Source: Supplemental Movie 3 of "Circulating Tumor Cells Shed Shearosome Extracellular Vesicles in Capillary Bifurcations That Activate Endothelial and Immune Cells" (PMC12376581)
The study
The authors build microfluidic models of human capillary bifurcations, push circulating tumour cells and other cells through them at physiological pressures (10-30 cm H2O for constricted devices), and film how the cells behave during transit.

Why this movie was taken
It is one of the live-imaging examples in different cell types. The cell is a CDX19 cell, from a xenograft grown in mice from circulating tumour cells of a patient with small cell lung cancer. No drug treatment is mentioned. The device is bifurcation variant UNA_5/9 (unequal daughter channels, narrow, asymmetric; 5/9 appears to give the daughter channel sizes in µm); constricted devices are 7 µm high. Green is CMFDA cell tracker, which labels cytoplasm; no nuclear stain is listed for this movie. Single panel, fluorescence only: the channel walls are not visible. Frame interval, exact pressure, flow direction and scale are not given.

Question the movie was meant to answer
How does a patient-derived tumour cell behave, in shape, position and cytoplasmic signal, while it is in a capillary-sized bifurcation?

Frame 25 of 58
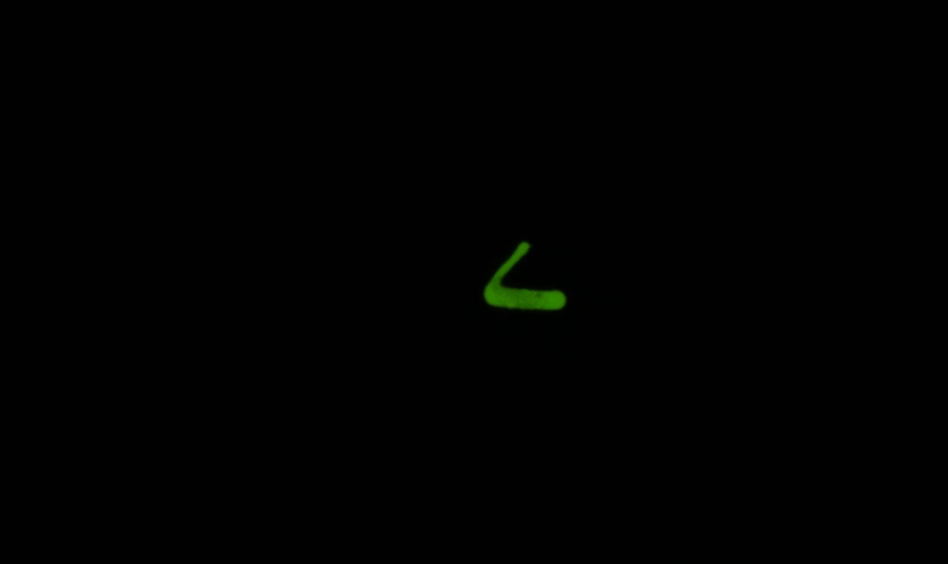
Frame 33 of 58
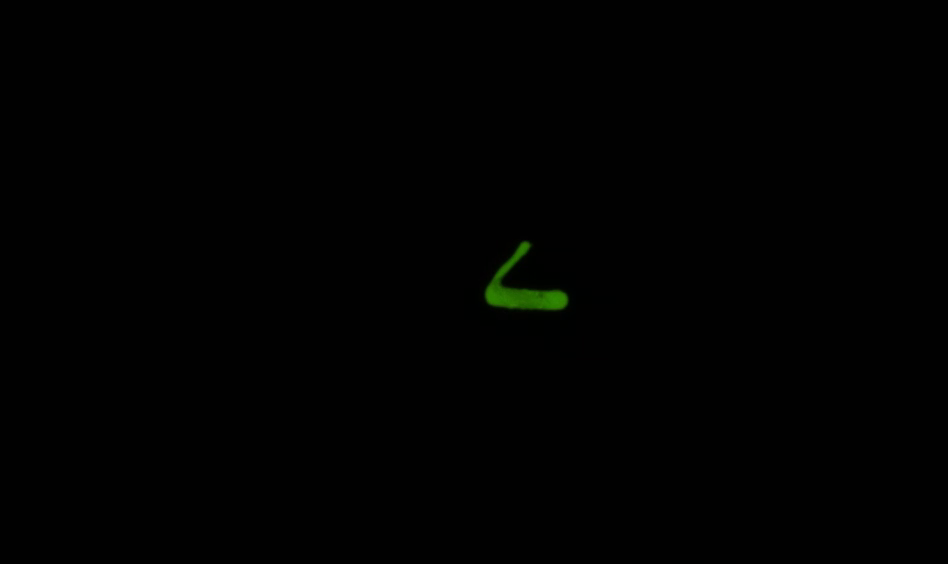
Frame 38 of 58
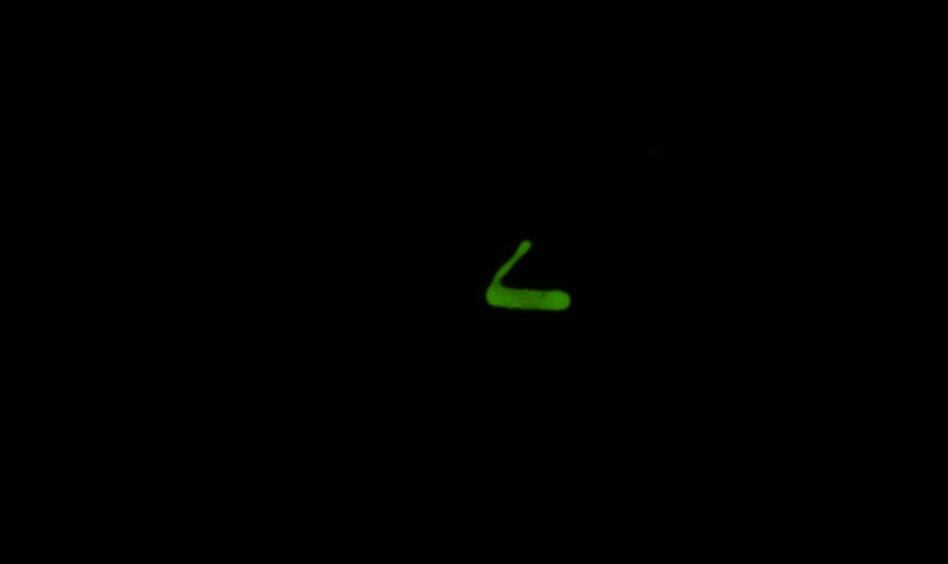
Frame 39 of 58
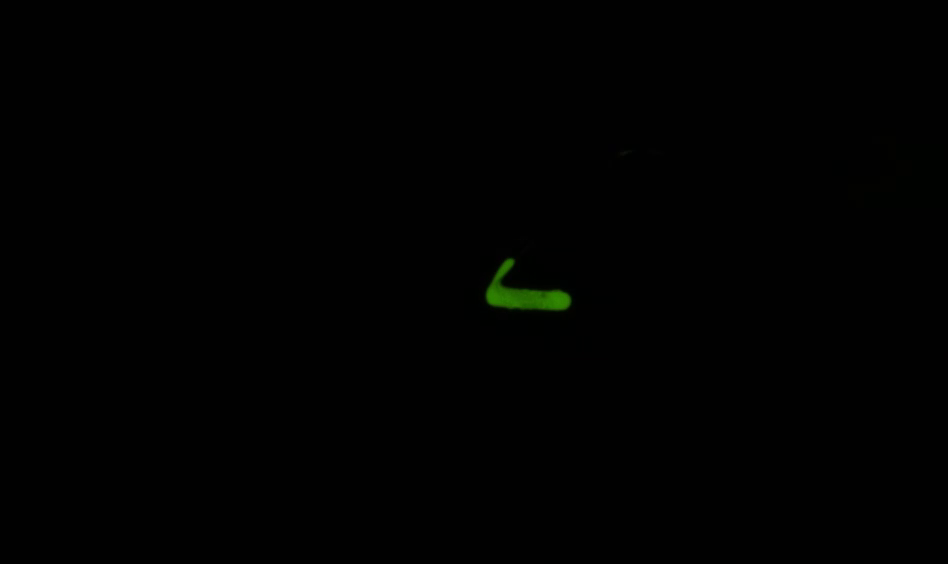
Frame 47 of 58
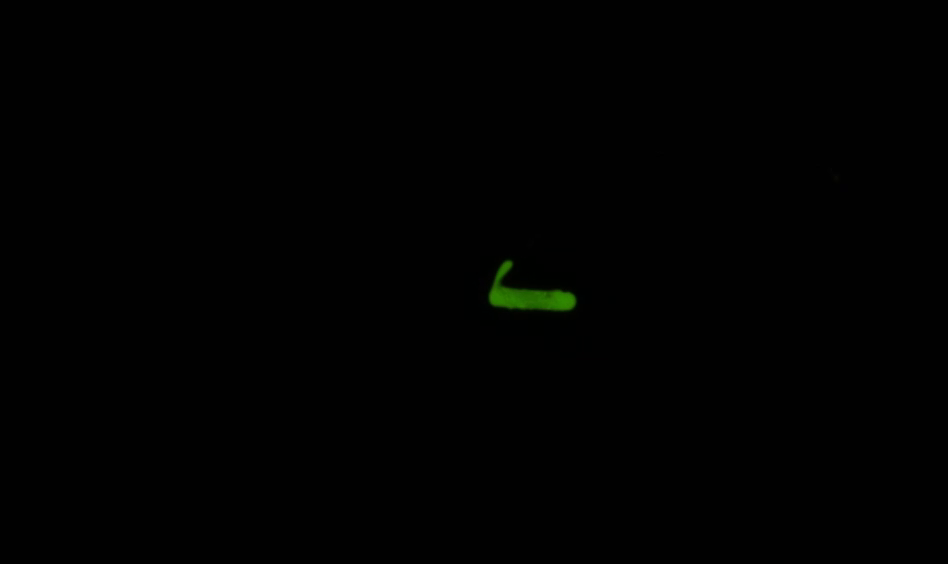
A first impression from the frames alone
Narrow arm necks and breaks partway along its shaft, shedding a bulb-like piece away from the dividing wall. Seen: the shaft forms a waist behind a broader tip, the tip lurches forward at frame 38, and at frame 39 the bulb is gone. A smooth stump ends near the former waist, and my earlier note measured a one-step loss of about 7% of total CMFDA. Inference: the arm pinched off as a large cytoplasmic fragment and both the stump and the body resealed. The paper's legend also describes one large vesicle shed, so shedding itself is not new. The unusual part is the break site: a wall acting as a knife should cut at the inner corner, but failure occurs inside the daughter, pointing to a mechanical weak point in the arm.

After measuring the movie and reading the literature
Squeezed tumour cell's side arm necks and snaps
A tumour cell caught across a tiny channel fork has its thinner arm drawn out until it snaps partway along the side channel and loses about 7% of its dye; a second cell in the same paper does likewise, so the break is not made by the wall's edge in either.

The cell lies across a fork of two narrow channels, its body in one branch and a thin arm in the other. The first reader saw the arm neck and snap partway along. In this one cell that is real: signal is flat to frame 38, drops 7.0% at frame 39 and does not come back. The body gains only 1.5k of the 17.2k that leaves the rows above it, and its brightness is steady, so this is neither retraction nor lost focus.

Two tests are missing or went the wrong way. Channel walls are not visible, so a local narrowing cannot be excluded. And more dye lay beyond the neck (21.7k) than was lost (15.7k), so the break was nearer the bulb or followed some backflow. The stump had recoiled and its end does not mark the break. The fragment is not clearly seen in this movie.

The arm loses about a quarter of its dye while its tip creeps forward, as expected of slow stretching. Two necks form. The one near the bend is thinner at first; the one further in overtakes it, thins by 13% in frame 38 while the first does not change, and is followed by the loss. Movie 2 shows the same order over three frames: the inner minimum goes 1933, 1686, 1167 against 1836, 1740, 1674 on the corner side, and here the lost signal does match the part beyond the neck. So in 2 of 2 single cells that could be measured, the corner-side neck was not the one that failed.

Other movies add less. Movie 5 comes apart inside the branch, but between beads from a cluster. Movie 4 breaks in two with unseen walls. Movie 6, which does not shed, shows no neck. Late in Movie 2 a small bead does separate near the branch mouth, so thinning there is not ruled out in general.

The paper reports the shedding as biomechanical, and Fig 1C already pictures a fragment leaving a stump in the branch; the passages read do not discuss break position. Flow-stretched megakaryocytes break between beads after a brief acceleration (PMC4761988).

Seen: stretching, two necks, loss. Untested: tension as cause, actin or membrane weakness, resealing. A special weak point is possible but not needed. Mapping break sites with walls and an actin label visible in many cells would settle it.

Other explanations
- Built-in weak point in the arm, for example thin cortical actin (about 10%): no actin label. The paper's Cytochalasin-D increase in shedding shows that actin matters, not where.
- Local wall defect or narrowing (about 5%): not excluded here. Against: the distal minimum wanders over about 30-41 px and Movie 2 breaks mid-branch in a UNA device. Movie 1's smooth walls are in another device.
- Bead-forming instability choosing the neck position (about 5%): two necks here, beads in Movie 5, but spacing is irregular (7-28 px).
- Dividing wall cuts like a knife (about 3%): the corner-side neck was not the one that failed, 2 of 2 cells. For it: later thinning does occur near the branch mouth. In Movie 2 a small bead separates from the withdrawing tail there at frame 30 and then trails the cell, and in Movie 3 the stump thins at the bend without a further step loss.
- Retraction or focus loss (under 2%): refuted by the lasting 7% loss and body gain of only 1.5k.

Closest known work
Nearest: PMC12376581 (source, opened). Same event; Fig 1C pictures a break inside the branch. Left as new: only the measurement that a corner-side neck is overtaken by a neck further in, 2 of 2 single cells.
- PMC4761988 (opened, keyword passages): anchored megakaryocytes stretched by flow break between beads, 'usually preceded by a brief acceleration'. Same: failure between swellings in a stretched arm. Differs: adhesive anchors, platelet-forming programme, minutes.
- PMC11042361 (preprint, opened, keyword passages): same shedding account, no break-site analysis in the passages returned.
- PMC13197843 (same group, opened, keyword passages): clusters coming apart at bifurcations, not breakage within a cell.
- PMC13419584, PMC6187458, PMC11205542: abstracts only. Neutrophil fragments in lung capillaries; droplet and bubble break-up in branches.

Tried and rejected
- Following the fragment in Movie 3: specks of 67-343 against 15.7k lost, not relied on.
- Movie 2 matter balance by narrow profiles gave too little (about 101k estimated) because glow was cut off; redone with whole pixels it agrees. Movie 2's later signal drifts upward, 447k at frame 25 to 467k at frame 37, so its photometry is good to only a few per cent.
- Movie 5 as a single-cell repeat: gaps open between beads inside the branch (frames 48-52), but the beads come from a cluster and may already be separate. Not counted.
- Regular bead spacing as proof of an instability: too irregular.
- Movie 4: splits between frames 109 and 110 and the detached piece holds about 20% (93.2k to 74.7k), but the walls are unseen and frames are near-identical in runs. Not counted for break site.
- Movie 6: thresholded signal falls 53.4k to 52.0k over frames 4-8 and to 47.7k at frame 10 when the cell is moving and blurred. No separate piece was found, but a small loss cannot be excluded.
- Movie 1: arm and fragment not resolved.

